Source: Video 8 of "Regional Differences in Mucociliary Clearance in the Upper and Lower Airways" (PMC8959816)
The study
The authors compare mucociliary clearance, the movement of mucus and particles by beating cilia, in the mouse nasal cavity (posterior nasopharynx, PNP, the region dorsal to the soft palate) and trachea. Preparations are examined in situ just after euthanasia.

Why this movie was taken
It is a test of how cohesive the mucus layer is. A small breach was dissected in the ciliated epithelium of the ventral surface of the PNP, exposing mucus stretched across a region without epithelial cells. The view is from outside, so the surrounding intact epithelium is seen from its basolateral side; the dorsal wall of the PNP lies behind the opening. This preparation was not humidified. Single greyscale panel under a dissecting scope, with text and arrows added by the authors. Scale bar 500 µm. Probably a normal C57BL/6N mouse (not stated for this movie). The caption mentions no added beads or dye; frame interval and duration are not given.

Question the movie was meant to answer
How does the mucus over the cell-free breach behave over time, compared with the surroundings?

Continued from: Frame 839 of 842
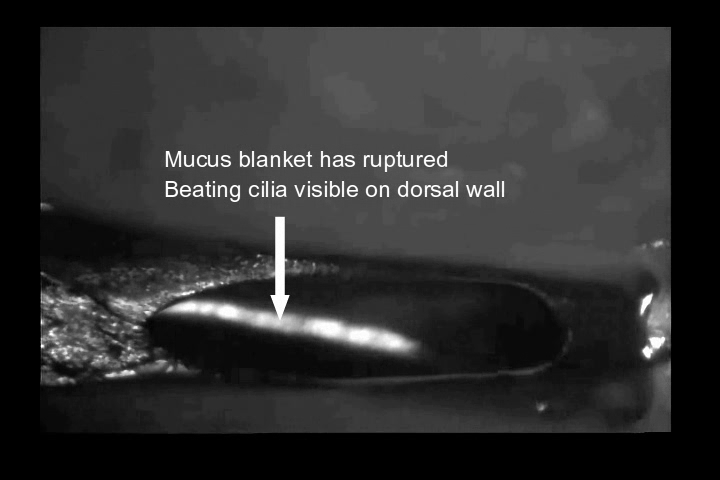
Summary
The posterior nasopharynx clears itself with ciliated cells that supply force and a mucin gel that carries material. If the gel is linked, mucus over a cell-free gap can be carried by cilia beyond its margins. Frame interval is unknown, so rates are per frame; distances are as projected in the view.

From frames 1 to 209 a continuous film slid toward the narrow end of the breach. Inclusions kept their arrangement and moved at about 1–2 µm per frame, one of them about 330 µm in all, while the basolateral epithelium stayed nearly still. The recording then skips time twice, at 209–211 and 221–223; transport toward the narrow end is visible between the two skips. From 223 to 547 the sheet kept moving the same way at about 0.6–1.2 µm per frame, without slowing before it failed. The rupture caption appears at 543, slightly early. The blanket broke at 547–549 in a continuous shot. Its inclusions vanished, and the long margins sprang apart by roughly 40 µm on each side within a few frames, then crept outward. The hole stayed open to the end, showing a fixed reflective band on the dorsal wall.

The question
Largely answered. The mucus over the breach moved as a cohesive sheet toward one end while the surrounding tissue held still, and it did so until it ruptured. Travel of intact patterns across a cell-free gap supports a blanket drawn by cilia beyond the gap, as the authors' label implies. The moving inclusions disappeared with the film, so they belonged to it and not to the dorsal wall, though traction from that wall is not excluded. In companion movies of the study, beads on the outside of a nasopharyngeal blanket also travelled across a breach, whereas beads over a tracheal gap kept their places. Absolute speed, anatomical direction and the match with mucus under intact epithelium are not shown here. The lower rate after the skips has no clear cause. Drying is a plausible but unmeasured cause of rupture.

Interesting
1. The margins recoiled when the film broke, widening the middle of the opening by roughly 100 µm by frame 635. The film was probably holding them together by gel or surface tension. Moderate confidence. Track rim marks through rupture in humid and dry air, and after mucolytic treatment.

2. The pale strand crept only about 50 µm between frames 225 and 537 while nearby mucus moved several times faster, yet it vanished with the film. It may be a thread or fold anchored at the rim, past which the gel slides or shears. Low to moderate confidence. Add beads to the strand and the adjacent mucus.

3. Beads of the band show through the film from 223 onward and stay fixed while mucus passes, so much of that sheen probably comes from the dorsal wall. Their irregular spacing, about 80–300 µm, is coarser than the roughly 50 µm metachronal wavelength of mammalian tracheas [PMC8827335], and they flicker no more than the tissue. Folds, fluid beads or patches of cilia could explain them. Low confidence. Use high-speed imaging, then acetylated tubulin staining.

